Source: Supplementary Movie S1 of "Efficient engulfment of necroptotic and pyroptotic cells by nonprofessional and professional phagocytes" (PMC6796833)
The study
The authors induce defined types of cell death (apoptosis, necroptosis, pyroptosis) in cultured cells and test how living cells, both professional phagocytes and ordinary neighbouring cells, deal with the dying ones.

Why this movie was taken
It is the live view of a co-culture of two mouse L929 fibroblast populations. Green cells are MLKL knockout (necroptosis-resistant) and express Lifeact-EGFP, which labels actin filaments. Red cells are L929 cells that can undergo necroptosis; in the text this is induced by TNF plus the caspase inhibitor zVAD (TZ). The supplement says red is the membrane dye PKH26, whereas the main text describes RFP-KDELR1, an endoplasmic reticulum protein, so the red label is uncertain. The grey image appears to be transmitted light. Single panel; the printed clock runs from 0 to 09:58:00 (read as h:min:s), about 2 min per distinct frame, with most frames apparently duplicated. Scale bar 20 µm.

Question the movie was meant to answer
How do the green cells and the red cells behave towards each other over time, and what happens to shape, actin signal and contacts?

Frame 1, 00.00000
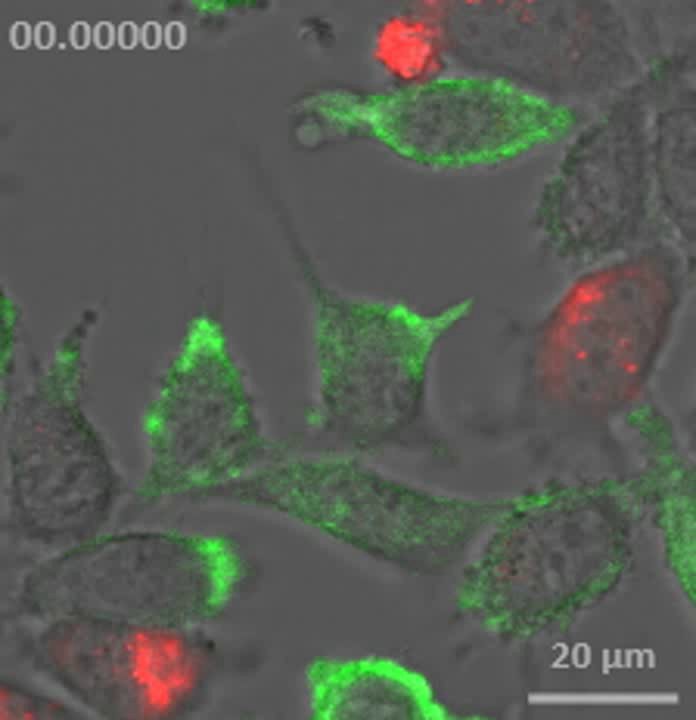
This is a co-culture of two L929 fibroblast populations, set up to ask what living cells do when neighbours die by necroptosis. In L929 cells, TNF with caspases blocked by zVAD lets RIPK1 and RIPK3 activate MLKL, which then permeabilises the plasma membrane. The Lifeact-EGFP cells lack MLKL, so they should survive the same treatment, and their reporter shows where F-actin gathers to drive protrusion, adhesion or possibly engulfment.

At the start, the Lifeact cells are spread and polarised as migrating fibroblasts. F-actin lines their cortex and concentrates in caps at a cell tip or one end, while one cell also holds a long, thin process. Reporter level varies widely between cells, so dim ones are not necessarily poor in actin.

The necroptosis-competent cells carry their label in clumps and puncta, which would fit internalised membrane dye but does not settle its identity. The ovoid one to the right keeps a smooth, intact outline without ballooning, so it shows no sign of lysis yet. A compact, heavily labelled body near the upper spindle-shaped Lifeact cell could be debris or part of an adjoining cell. Faint specks of this label within a lower Lifeact cell might reflect earlier transfer. No engulfment is evident, and the frame does not show when TZ was added.

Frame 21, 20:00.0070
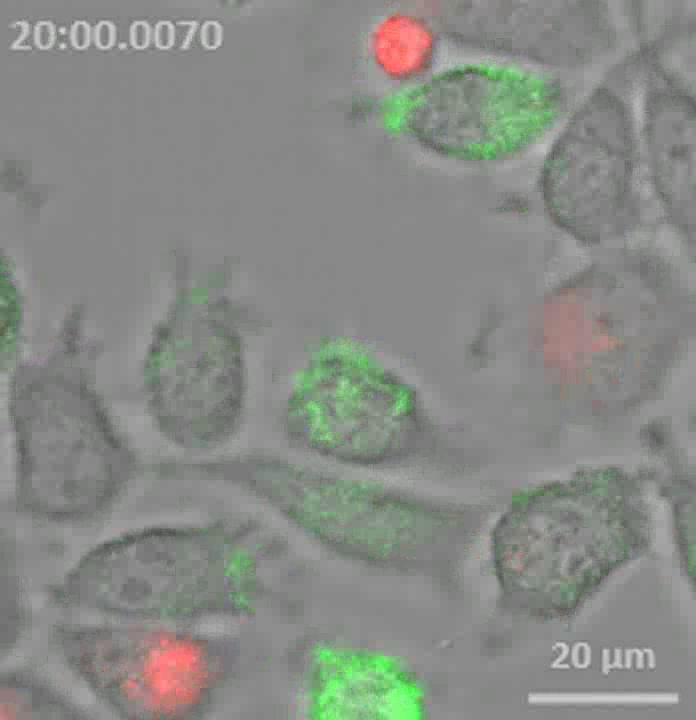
Over about 20 minutes, the Lifeact cells mainly pull in and reposition their protrusions. The cell with the long, thin process loses it within the first few minutes; a short, F-actin-rich stub remains, is absorbed by about 10 minutes, and the cell rounds up with F-actin in cortical ridges and patches. This fits actomyosin contraction after adhesions release. The upper spindle-shaped cell also draws in its end, while the teardrop-shaped cell pulls away from the cell below and extends faint processes. Its strong actin cap is gone by about 12 minutes and the lower-right cell's cortical actin fades too, but the field blurs over the same minutes, so a shift of focal plane may explain part of that loss. These cells remain intact, so their rounding looks like motility rather than death.

The ovoid necroptosis-competent cell changes more ominously: its label fades and gathers on one side, and its outline becomes flatter and less distinct. Early swelling or membrane failure could explain this, but the changing focus and background could too. The compact labelled body becomes rounder and smoother, perhaps a rounded dying cell or fragment. It still lies beside the upper Lifeact cell, with no actin cup around it and no engulfment visible.

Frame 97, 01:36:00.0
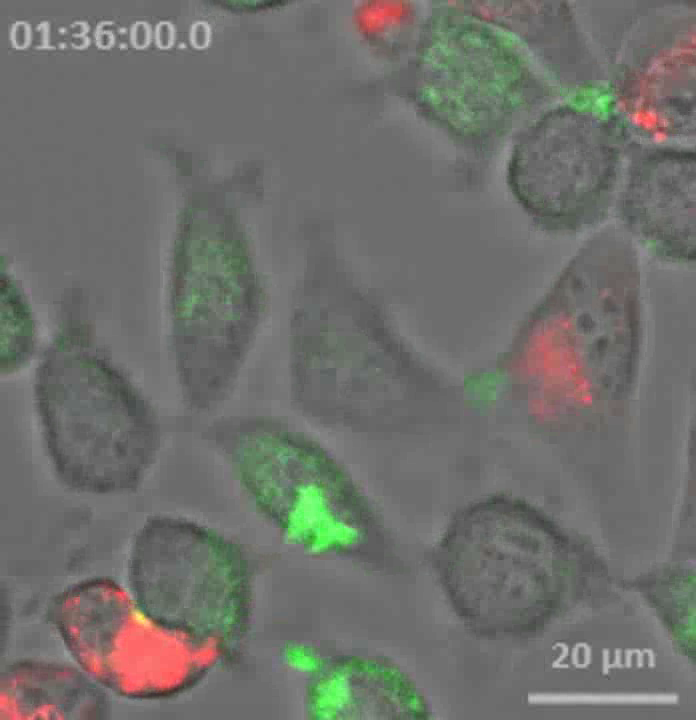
Over these 76 minutes, one necroptosis-competent cell already swells and probably lyses, while the other cells make closer contacts. The upper-right labelled cell comes into view rounded at about 01:17, and from 01:23 to 01:32 a clear envelope stands off its label-rimmed nucleus, as expected when MLKL pores let in ions and water. By 01:36 that envelope is no longer visible. An actin-rich band along the upper Lifeact cells' border gives way to a focus beside this cell from about 01:28, before the envelope goes. The compact labelled body remains outside the Lifeact cell.

The lower-left Lifeact cell rounds up by about an hour, then presses against its necroptosis-competent neighbour, with a line of F-actin at the interface by 01:18. The label overlap there at 01:36 may be simple apposition: the labelled cell is the one doing the wrapping and still has a clear outline, so this is not engulfment of a corpse.

The central spindle cell forms F-actin patches that disappear and return larger, with no labelled target beside them, suggesting ruffling or macropinocytosis. The cell that had rounded respreads into a dim triangle, and its F-actin-tipped process reaches the ovoid labelled cell at about 01:09 and again from 01:34, while that cell still looks alive. The ovoid cell becomes a sharply outlined spindle with visible nucleoli, so my earlier suspicion of membrane failure was probably wrong.

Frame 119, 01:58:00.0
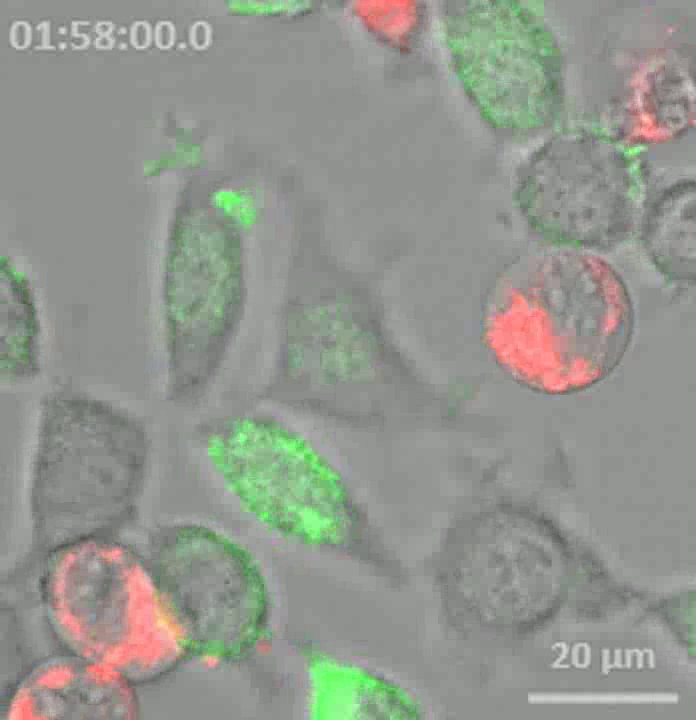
More necroptosis-competent cells now swell, while the Lifeact cells stay intact. The spindle-shaped one pulls its tail into a thin strand from about 01:46, loses it by 01:52 and is a smooth sphere nearly 20 µm across by 01:58. Nucleoli-like bodies remain visible, arguing against mitotic rounding; the lack of blebbing fits early necroptotic swelling, probably as MLKL pores let in ions and water. Its label is retained, so rupture is not shown. As it rounds, the triangular Lifeact cell's actin-rich contact fades.

The lower-left pair of labelled cells also become rounder. One gives up its wrapped tip, leaving small labelled specks beside its Lifeact partner, which gathers F-actin near that edge. This could be early trogocytosis-like nibbling or simply retraction debris; uptake is unproven. The upper-right labelled cell, its envelope already lost, shrinks around a dark, granular nucleus, as a corpse would after lysis.

Elsewhere, the central spindle cell's large actin patch disperses and the left spindle builds actin at its tips, so these cells keep ruffling away from labelled cells too.

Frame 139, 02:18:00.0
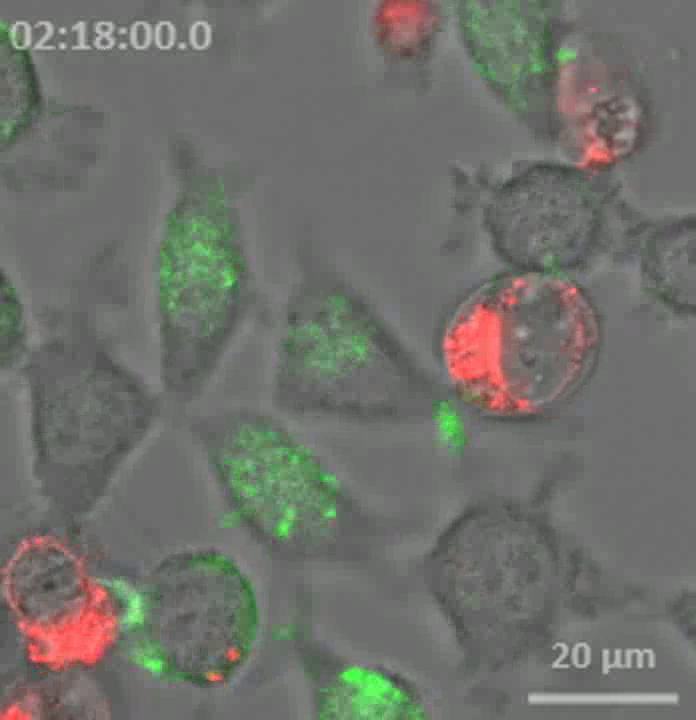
The necroptosis-competent cells pass from swelling to probable lysis, and Lifeact neighbours direct actin at them. In the lower-left pair, the cell beside the rounded Lifeact cell balloons, its clear plasma membrane lifting off the labelled interior until about 02:11. By 02:15 that envelope is gone, leaving a shrunken, dark-centred nucleus and compacted label, as expected if MLKL pores led to rupture. The label rims the nucleus, which favours the ER reporter, although a dye spreading through the membranes of a permeabilised cell could do the same.

The Lifeact partner first lines the contact with F-actin, then, as the corpse shrinks away, extends actin-rich protrusions that keep hold of it. Its labelled specks now lie within its outline and stay there, supporting uptake of fragments, though one focal plane cannot prove it. The corpse itself is not engulfed.

The large sphere stays swollen but unruptured, and two Lifeact neighbours touch it: a dim round cell lines their contact with F-actin at about 02:06-02:11, and the dim triangular cell reaches it with an actin-rich tip by 02:15. The upper Lifeact cell also forms a focus beside the upper-right remnant. Contact-triggered signalling is plausible, but chance ruffling remains possible.

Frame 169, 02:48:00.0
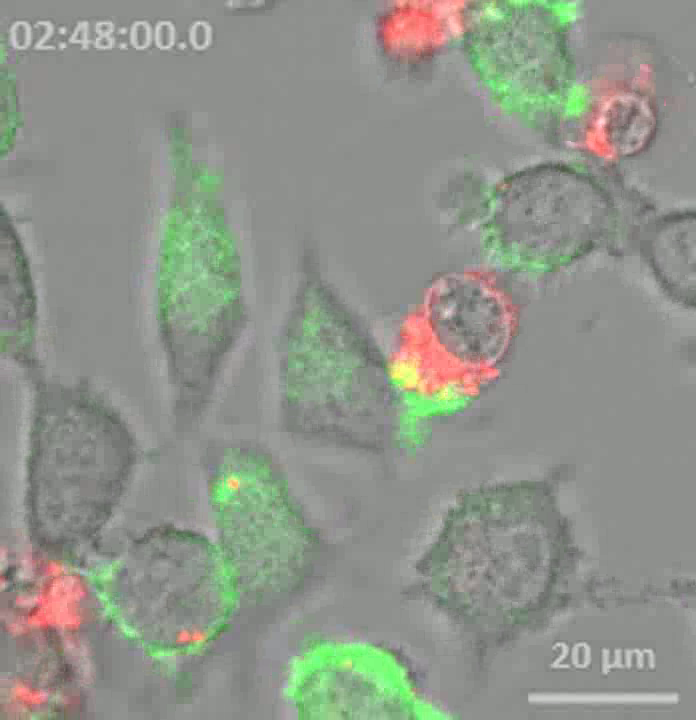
The large necroptotic sphere now loses its envelope, and its Lifeact neighbour's actin stays engaged with the corpse. The clear rim is still present at 02:21, shrinks onto the contents between about 02:22 and 02:26, and by 02:48 the cell's shrunken, granular nucleus, rimmed by label, sits beside compacted cytoplasm, as expected once MLKL-permeabilised membrane fails.

An F-actin arc lines the sphere from about 02:20, so contact begins before this collapse. The actin then thickens into a wedge lasting more than 20 minutes, far longer than the earlier fleeting ruffles, which weakens my chance-ruffling explanation. It appears to come from the dim triangular cell. Label overlap there could mean nibbling or just layering; the corpse is not enclosed. The upper Lifeact cell likewise holds actin against its remnant.

A labelled speck appears in the central spindle cell by about 02:35 and persists, with actin beside it by 02:48, suggesting fragment uptake. The lower-left corpse crumbles while its partner keeps its specks. The bottom cell's large actin crescent has no obvious corpse beside it, so ruffling continues independently too.

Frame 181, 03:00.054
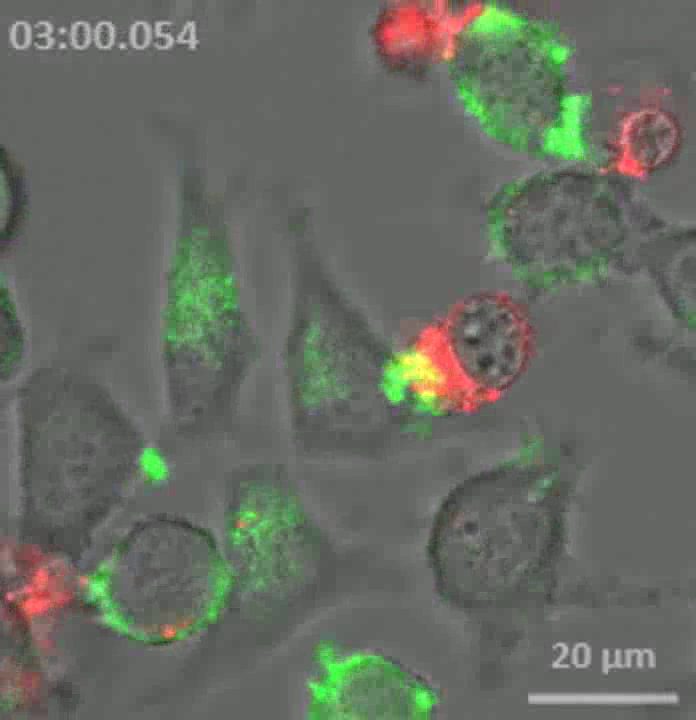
The Lifeact cells keep working at the necroptotic corpses, with contact actin being rebuilt rather than closing into a phagocytic cup. Around the newly ruptured cell, the F-actin wedge lies along the corpse's lower edge until about 02:52, then shrinks there and concentrates on the side facing the triangular cell. By 02:58 it is continuous with that cell's margin, strengthening my view that it belongs to it. Actin overlaps more of the labelled cytoplasm, as gripping or nibbling might produce, but no detached fragment is visible inside the cell. The corpse's nucleus shows sharper dark clumps, probably chromatin condensing after lysis, though focus may contribute.

The upper Lifeact cell expands its actin focus into a broad protrusion from about 02:56, yet a gap opens as the remnant shifts away, so contact is not needed to sustain it. The rounded lower-left cell keeps its labelled specks and its actin contact with debris. The dim left cell builds a bright actin tip with no corpse beside it: spontaneous protrusion continues too.

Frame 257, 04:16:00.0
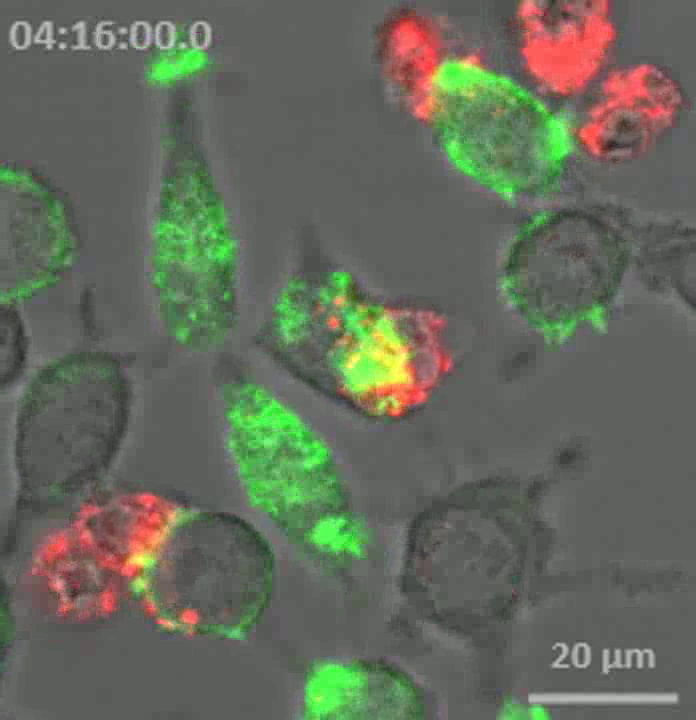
The triangular Lifeact cell moves from holding its necroptotic neighbour to what looks like piecemeal uptake. It first works ragged, actin-rich protrusions over the corpse's labelled cytoplasm. Between about 03:38 and 03:51 these broaden into a thick band, while the corpse shifts toward the cell and its nucleus shrinks and loses definition. By 04:03 labelled puncta lie well behind the actin front, and they persist at 04:16, when the cell has shortened and its outline runs along the corpse's lower side. This confirms that the wedge was its own and strongly supports engulfment, probably triggered by exposed lipids such as phosphatidylserine. Part of the corpse still projects, so enclosure is incomplete, and one focal plane cannot prove internalisation.

The upper Lifeact cell, now among three labelled bodies, briefly sweeps an actin protrusion along one near 03:25, then keeps actin at its contacts; labelled puncta appear inside its contour from about 03:41. The rounded lower-left cell spreads a curved, actin-lined contact over the nearer of two corpses that now lie side by side. Its specks blur into faint granules from about 03:27 to 03:47, then sharp ones line its rim again, so they may not all be the original ones.

The cell beside it elongates and builds actin without a corpse; its labelled speck fades from view, through digestion, bleaching or focus.

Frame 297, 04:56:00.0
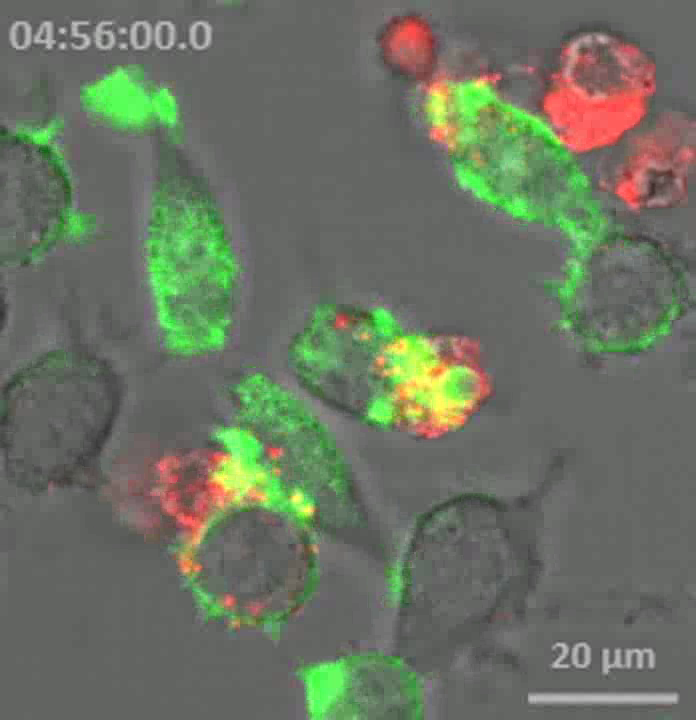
The central Lifeact cell now redirects its protrusion toward the nearer of the two lower-left corpses and joins the rounded cell in working on it. It still has an actin-rich tip at its far end at 04:36, when a wedge of F-actin forms on its side facing the corpse. By 04:43 the wedge is a broad protrusion touching the corpse, and the old tip has faded, as if the two fronts compete for actin regulators such as Rac. The protrusion then overlaps the labelled cytoplasm, and labelled puncta lie over the cell body by 04:49 and remain at 04:56, suggesting nibbling. The corpse and rounded cell shift toward it, possibly through traction; the second corpse, behind the first, blurs as if lying at another depth.

The rounded cell gains more specks around its rim. The triangular cell splits its actin band into patches, one encircling a piece of corpse by 04:56, like a local phagocytic cup; fragments behind it support piecemeal uptake. The upper Lifeact cell overlaps part of its remnant, leaving a compact ball outside.

The left spindle withdraws and rebuilds its actin tip without a corpse.

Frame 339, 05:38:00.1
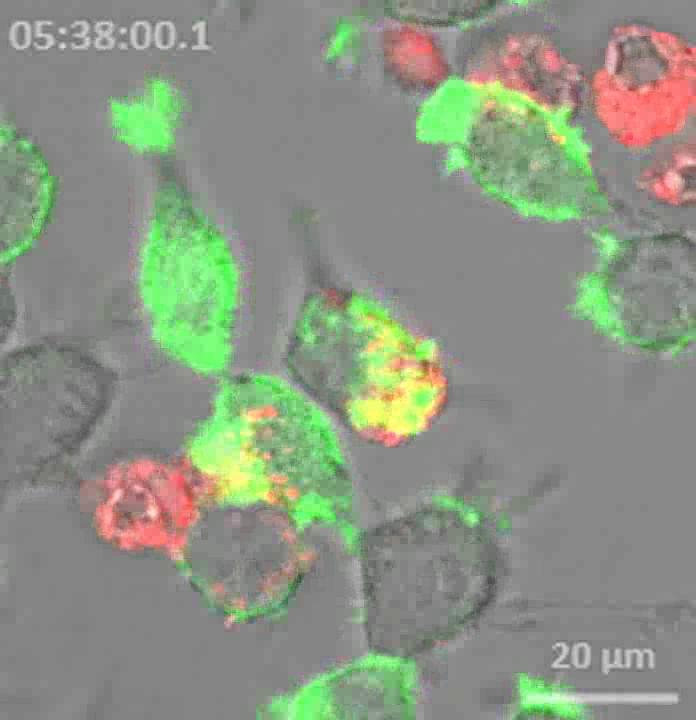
The triangular Lifeact cell now brings most of its necroptotic corpse within its own contour, while the central and rounded cells share out another. Around the triangular cell's prey, the projecting lobe draws in by about 05:10. By 05:38 cell and corpse form one compact oval, with actin patches interleaved through labelled material, as if several small cups were closing at once rather than one large cup. A labelled rim at the far edge may still be outside.

The central cell broadens its actin front over the nearer lower-left corpse, and more labelled puncta gather behind it and persist beside its nucleus. This fits internalised vesicles moving inward, though layering remains possible. That corpse dwindles to a small dark remnant and labelled shreds wedged between the two Lifeact cells by about 05:31, as if pulled apart between them. The ring-shaped body seen clearly beside them from 05:17 is probably the second corpse, still outside; the rounded cell carries several specks.

The upper Lifeact cell throws out broad protrusions by 05:31, yet its label overlap shrinks as a granular remnant becomes visible beside it, so some earlier overlap was probably layering. The left spindle shifts actin into its front half and later rebuilds its tip, without a corpse.

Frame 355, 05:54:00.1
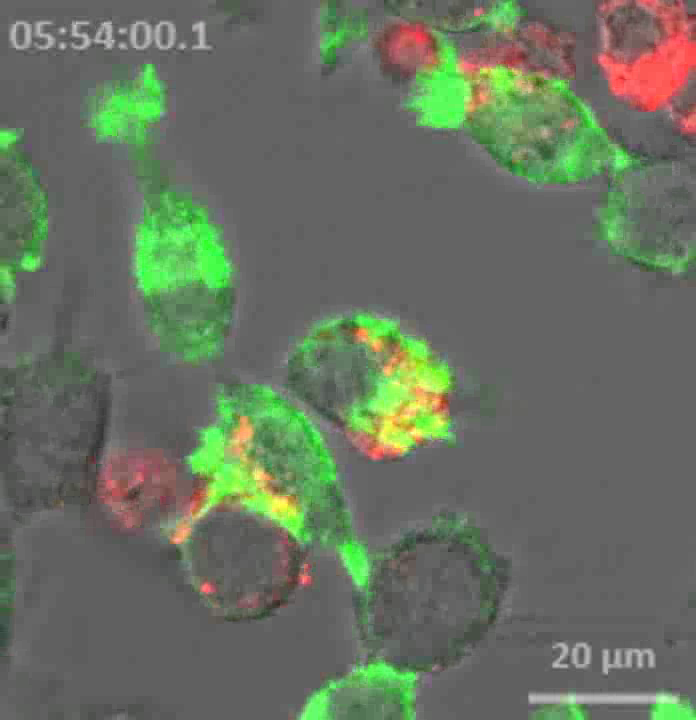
The central Lifeact cell now reaches for the second lower-left corpse and does not hold it. Its actin front becomes ragged and extends onto this corpse at about 05:49, then pulls back. By 05:54 the corpse stands apart and its label is paler, while a drawn-out labelled strand remains between the central and rounded cells. Traction may have torn pieces off, as in trogocytosis, though the strand may instead be left from the first corpse, and the pale label could mean that the second has moved out of focus. Labelled puncta persist beside the central cell's nucleus. This cell also pushes an actin-rich foot between its two lower neighbours, so it is not committed to one target.

The triangular cell withdraws its thin tail by 05:46 and rounds around its prey. Actin now borders much of the formerly exposed labelled rim, supporting further enclosure, but its lower edge still looks uncovered.

The rounded cell keeps its specks as cortical actin weakens. The upper Lifeact cell's protrusion reaches the compact ball without enclosing it. The left spindle again concentrates actin in its front half without a corpse.

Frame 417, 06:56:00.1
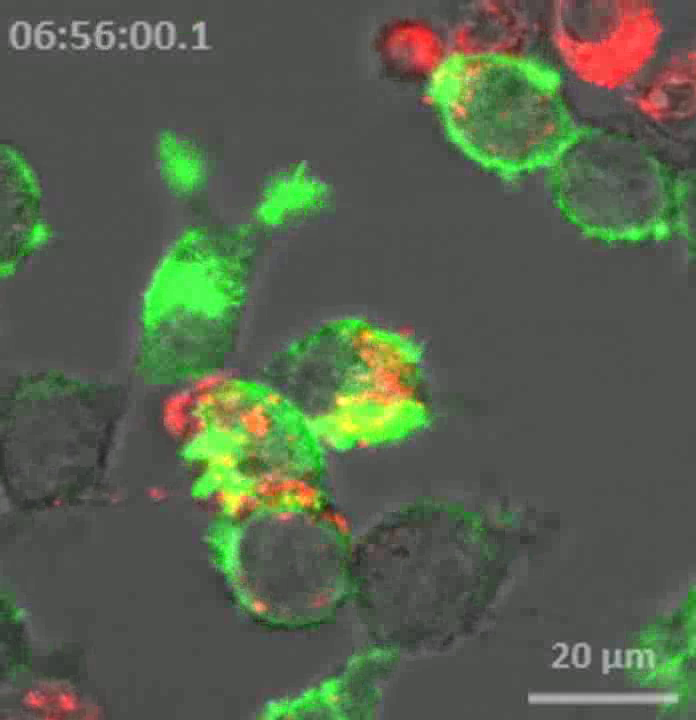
The triangular Lifeact cell seems to be finishing its engulfment, while the central cell recaptures the second corpse. In the triangular cell, scattered actin patches merge by 06:46 into a band along the once-uncovered lower edge, and cortical actin borders the far rim. Much of the label beside its nucleus is now nearly actin-free, as expected when phagosomes close and shed F-actin, though a small piece still projects.

The second corpse drifts as a blur toward the dim left cell by 06:03, then swings back to the central cell's edge by 06:09. It is probably the source of the labelled material that reappears at that cell's actin front and by 06:46 curls around it as a lobe, with more puncta inside. The central cell pulls in its foot by 06:35 and rounds. Labelled beads stay strung along a fine line toward the dim left cell from about 06:19, as a stretched and broken tether would leave, which suggests tearing.

The rounded cell keeps its specks and rebuilds cortical actin. The upper cell rounds too, but still touches the compact ball without enclosing it. The left spindle, carrying no label, loses its tip and grows two, probably competing fronts. Its rear comes up against the labelled lobe without building actin there, so contact alone need not trigger a response.

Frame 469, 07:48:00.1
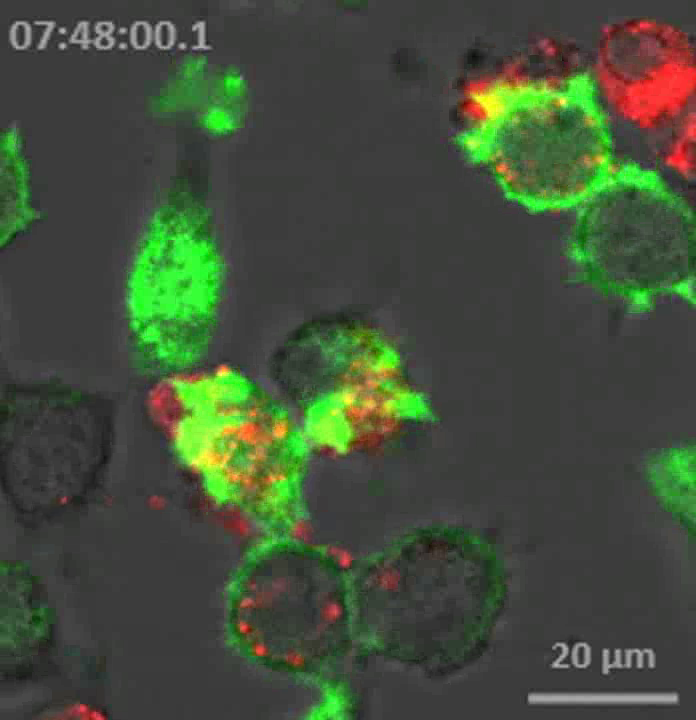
The Lifeact cells now carry their necroptotic cargo while moving and handling more of it. The triangular cell extends an actin-tipped process away from its prey from about 07:01, then withdraws it by 07:39, so a large load does not stop it from probing. Its labelled material becomes more granular and mixed with actin patches, perhaps phagosomes fragmenting or cups still closing. Dull label lies beyond the actin at its lower edge, so my "finishing" reading was probably early.

The central cell builds a thick actin front over the corpse material. More puncta fill its body, while some label remains outside at both ends, consistent with continued piecemeal uptake.

The upper cell separates from its Lifeact neighbour by 07:22, elongates, then rounds and rejoins it by about 07:40. It keeps puncta around its nucleus throughout, and actin overlaps the compact ball at the end, without proven enclosure. The rounded cell's specks look more distinct and more numerous, possibly as cargo gathers in endolysosomes.

The left spindle's two tips resolve into one dominant process by 07:13, supporting competition between fronts. Its rear again abuts the central cell's labelled lobe, with no actin built against it.

